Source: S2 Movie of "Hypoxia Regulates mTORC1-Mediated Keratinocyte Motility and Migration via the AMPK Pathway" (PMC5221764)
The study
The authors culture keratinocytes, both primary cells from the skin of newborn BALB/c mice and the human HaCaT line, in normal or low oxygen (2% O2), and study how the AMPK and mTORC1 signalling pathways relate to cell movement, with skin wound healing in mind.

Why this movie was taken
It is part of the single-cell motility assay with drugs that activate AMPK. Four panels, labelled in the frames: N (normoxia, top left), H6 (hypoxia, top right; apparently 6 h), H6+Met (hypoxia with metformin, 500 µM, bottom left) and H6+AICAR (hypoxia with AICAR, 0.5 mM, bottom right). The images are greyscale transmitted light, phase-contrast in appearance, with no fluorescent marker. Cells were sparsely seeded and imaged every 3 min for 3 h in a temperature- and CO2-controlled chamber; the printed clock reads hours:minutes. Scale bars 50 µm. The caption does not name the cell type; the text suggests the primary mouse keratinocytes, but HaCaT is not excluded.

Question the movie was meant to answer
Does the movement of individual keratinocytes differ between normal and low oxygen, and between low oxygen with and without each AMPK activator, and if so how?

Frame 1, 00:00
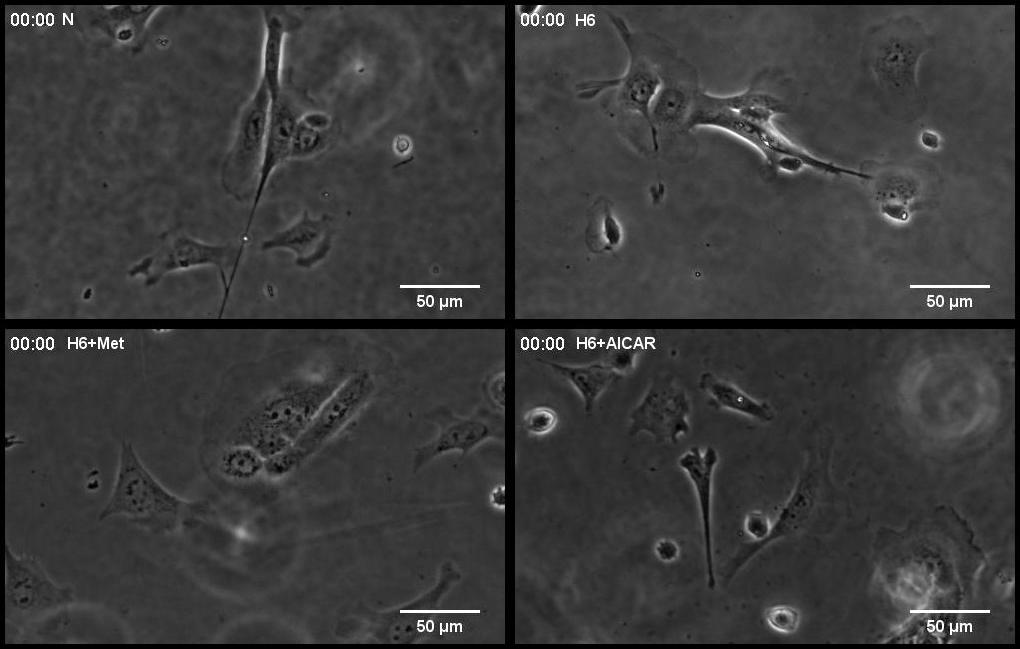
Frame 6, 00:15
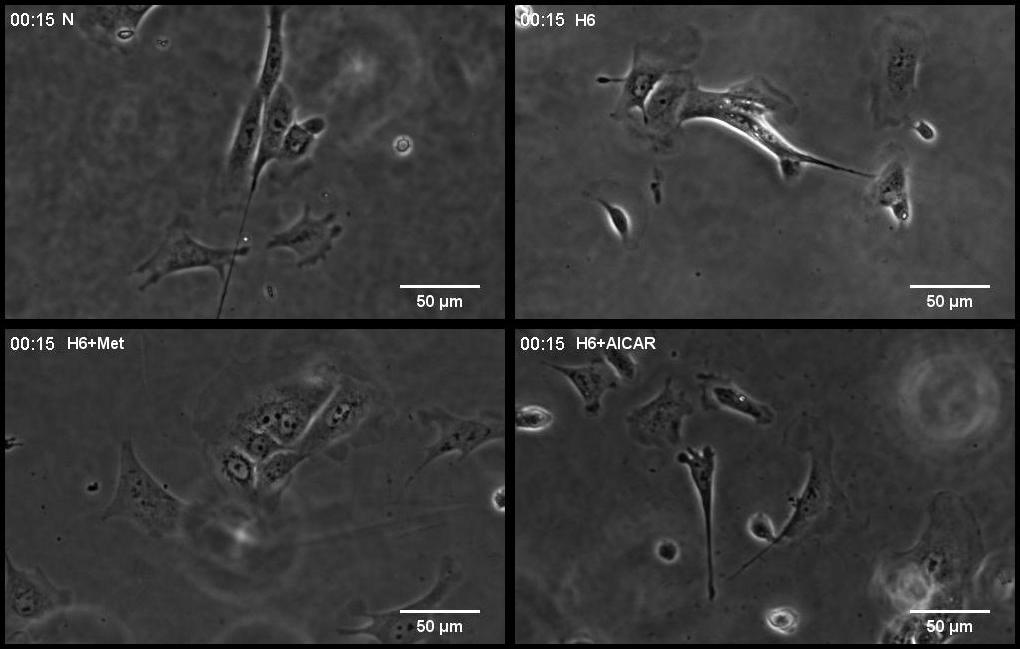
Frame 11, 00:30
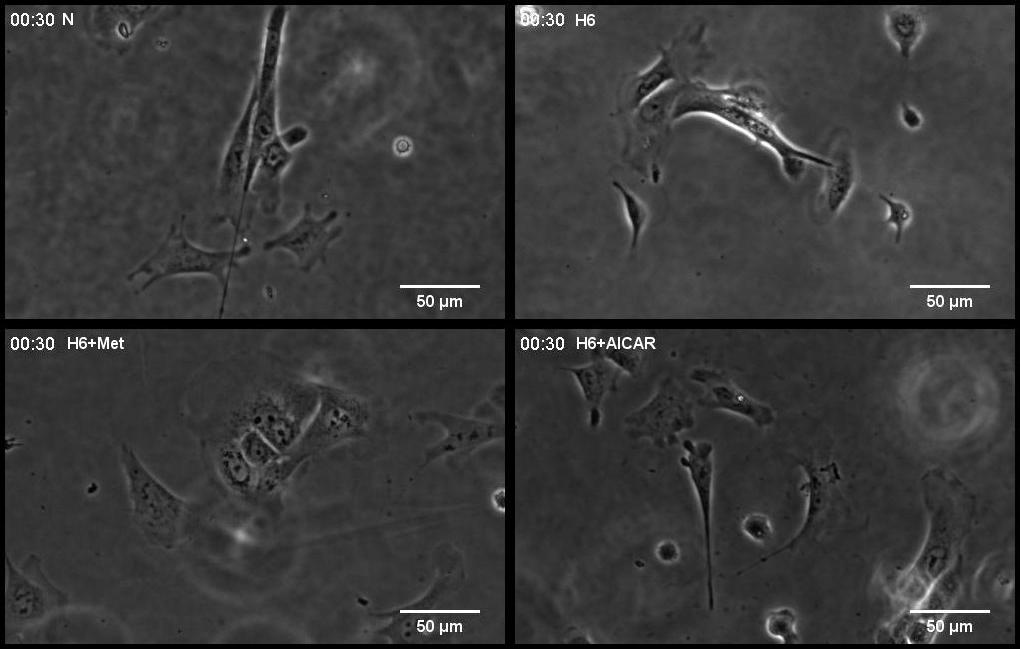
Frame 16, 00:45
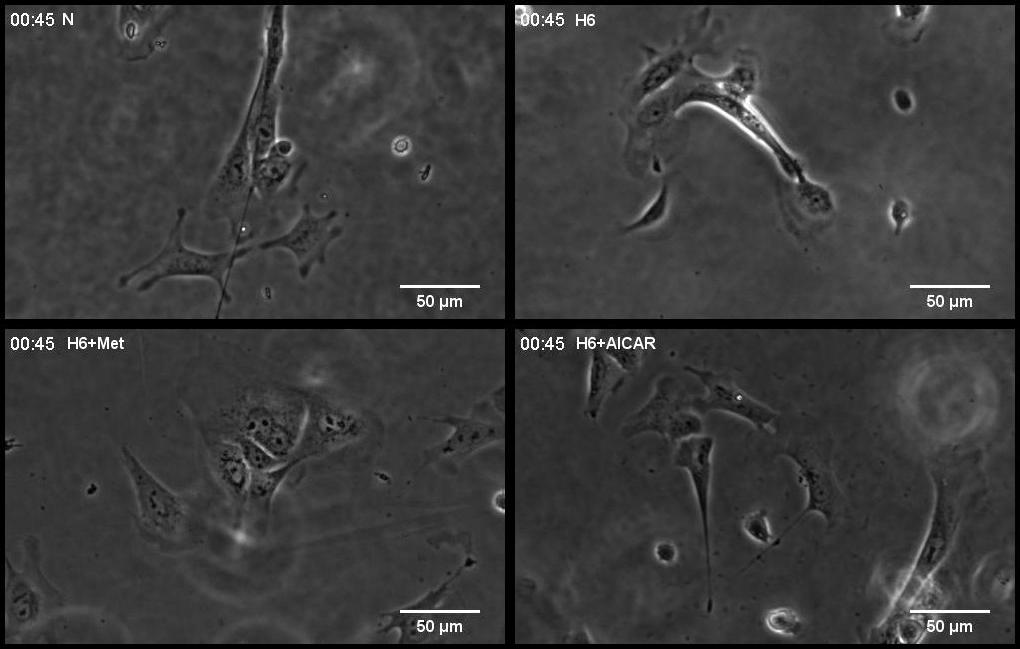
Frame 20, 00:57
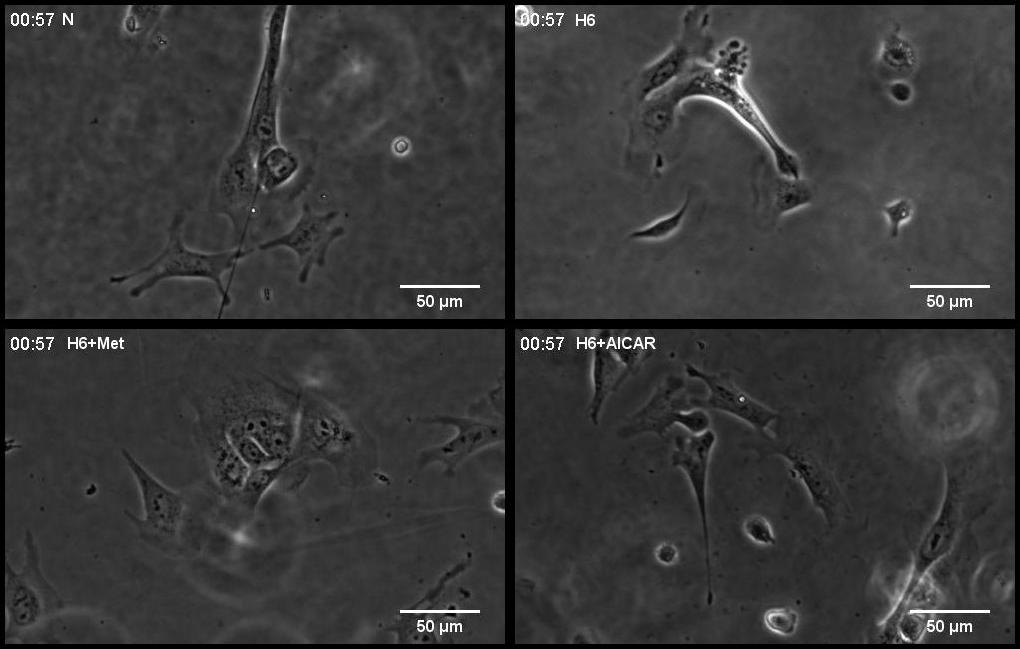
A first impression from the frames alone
Contact state may explain travel as well as oxygen or drug does. Seen in the earlier measurements: hypoxic group cells averaged about 0.4 µm/min, within the normoxic range, while hypoxic movers and the AICAR crawler averaged about 1.0-1.2. The AICAR crawler is also free of a compact group. Inference: hypoxia might increase the fraction of cells able to leave contacts, without raising every cell's speed, and AMPK activation might act on that fraction. Contact is not sufficient: the AICAR tapered cell, metformin triangular cell and normoxic spread cells can stay put despite few neighbours, and the glider travelled while tethered.

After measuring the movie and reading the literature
Touching neighbours does not explain low-oxygen speed-up
In two movies, skin cells in low oxygen were on average nearly twice as fast as cells in normal oxygen even when only cells not touching a neighbour were compared, so contact is unlikely to be the main reason, although contact with well-spread neighbours may still damp the effect.

The question cannot be settled fully here: there are only two normoxic and three vehicle-hypoxic fields, and too few contact-free drug-treated cells (3 metformin, 5 AICAR) to test the drug half.

The first reader saw fast loners and slow groups and asked whether contact explains travel as well as oxygen does. The speeds are right. Hypoxic group cells move at 0.28 and 0.42 µm/min, all five normoxic cells at 0.20-0.51, and three hypoxic movers and the AICAR crawler at 0.97-1.25. Fields barely drift.

The rule does not hold across all 25 tracked cells (rho -0.12, p=0.57). One mover travels at 1.20 µm/min against a small round cell and 1.04 when free; another hypoxic cell, free most of the time, hardly moves. In fairness to the reader, within this movie condition explains no more variance than contact (0.10 against 0.09), and its grouped hypoxic cells are indeed as slow as normoxic ones.

The second movie adds isolated normoxic cells, and they are slow: 0.31 µm/min in six cells. Pooled, hypoxic cells are 1.92 times faster overall (22 against 15 cells), 1.92 times in non-contact steps and 1.81 times strictly free. None of these is significant unless small compact cells are dropped post hoc. Seven of 17 non-contact hypoxic cells exceed 0.6 µm/min, against none of nine normoxic. Low oxygen did not reduce time in contact (39% against 41%), and 14 cells seen in both states show no consistent change (p=0.86), though nine were faster when free.

One result goes the other way. Among cells touching a spread neighbour, the hypoxic advantage shrinks to 1.21 (seven against seven, p=0.32), and large hypoxic cells are slower there than out of contact (p=0.033). One further hypoxic cell, travelling at 1.68 µm/min along its neighbours, restores the ratio to 1.64 and removes the significance. So a damping effect of contact is open, but contact as the main explanation is not supported.

The paper reports the oxygen and drug effects in Fig 6 without any contact split that I found. Hypoxic loss of E-cadherin in HaCaT is printed (PMC8758332), so the idea was sensible. Why some hypoxic cells move and others stay is untested; cell state is a guess, as the movies carry no marker.

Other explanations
1. Contact or its loss is the main driver of the oxygen difference. About 5%. For: the H6 group in this movie is slow, and R2 of contact and condition are equally low here. Against: 0 of 9 non-contact normoxic cells are fast; equal contact occupancy; null paired test.

2. Interaction: hypoxia acts on cells in either state but contact with spread neighbours blunts it. About 25% as a real and sizeable effect. For: ratio 1.21 in spread-neighbour contact against 2.44 in large non-contact cells; ratio-of-ratios bootstrap 1.27-3.07 without q1. Against: 0.81-2.76 with q1; post hoc class; few fields.

3. The drug effect is a contact effect. Undecided. Metformin and AICAR cells are in contact at 69% and 51% of time points, hypoxic vehicle 39%. In spread-neighbour contact the speeds are 0.43 (5 Met), 0.33 (4 AICAR) and 0.44 or 0.59 (hypoxia, without or with q1). Pooled H against drugs p=0.40, all cells.

4. Intrinsic cell state separates movers from stayers. Plausible, untested: small compact class alone gives R2 0.32 of log speed, but the class is post hoc and has only one normoxic member.

5. Drift or click noise for the movers: under 5%, net 93-130 µm.

6. Field choice by the authors: likely contributes, not measurable.

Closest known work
PMC5221764 (opened, passages and figures): same experiment; hypoxia raises, Met and AICAR lower speed. Left over: splitting by contact, done here, gives a null main effect and an unresolved interaction.
PMC8758332 (opened, passages): hypoxic HaCaT lose E-cadherin, gain N-cadherin and vimentin, become spindle shaped (most marked at 12 h) and close scratches faster. Nearest printed basis for 'hypoxia frees cells'; no speed by contact state in the passages read.
PMC4437307 (opened, passages): same seeding density, newborn BALB/c keratinocytes; 2% O2 preconditioning raised trajectory speed 13% in an electric field, moderately without; no contact split in the passages read.
PMC3422298 (opened, passages): MDCK contact lifetimes and migration speed; no oxygen or keratinocytes in the passages read.
PMC6904747 (opened, passages): stem-cell keratinocyte colonies are more locomotive; intrinsic heterogeneity, no hypoxia in the passages read.
PMC2927909 (abstract only): review of contact inhibition of locomotion.

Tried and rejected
Automatic segmentation with overlap linking kept mostly slow, small objects and lost nearly all known fast cells; it failed its positive control and is not used. The first summary stopped on an error and was rerun. Counting every touch as one class hid the spread-neighbour result, so the class was split; the first split left out q1's fast steps in contact, so its 'without q1' line is identical to the full one, and this was corrected. The thick bright H6 cell and other cells of the H6+DMSO strands were viewed but not tracked for lack of clear identity. The m1 persistence of 1.31 is an artefact of a skipped frame.

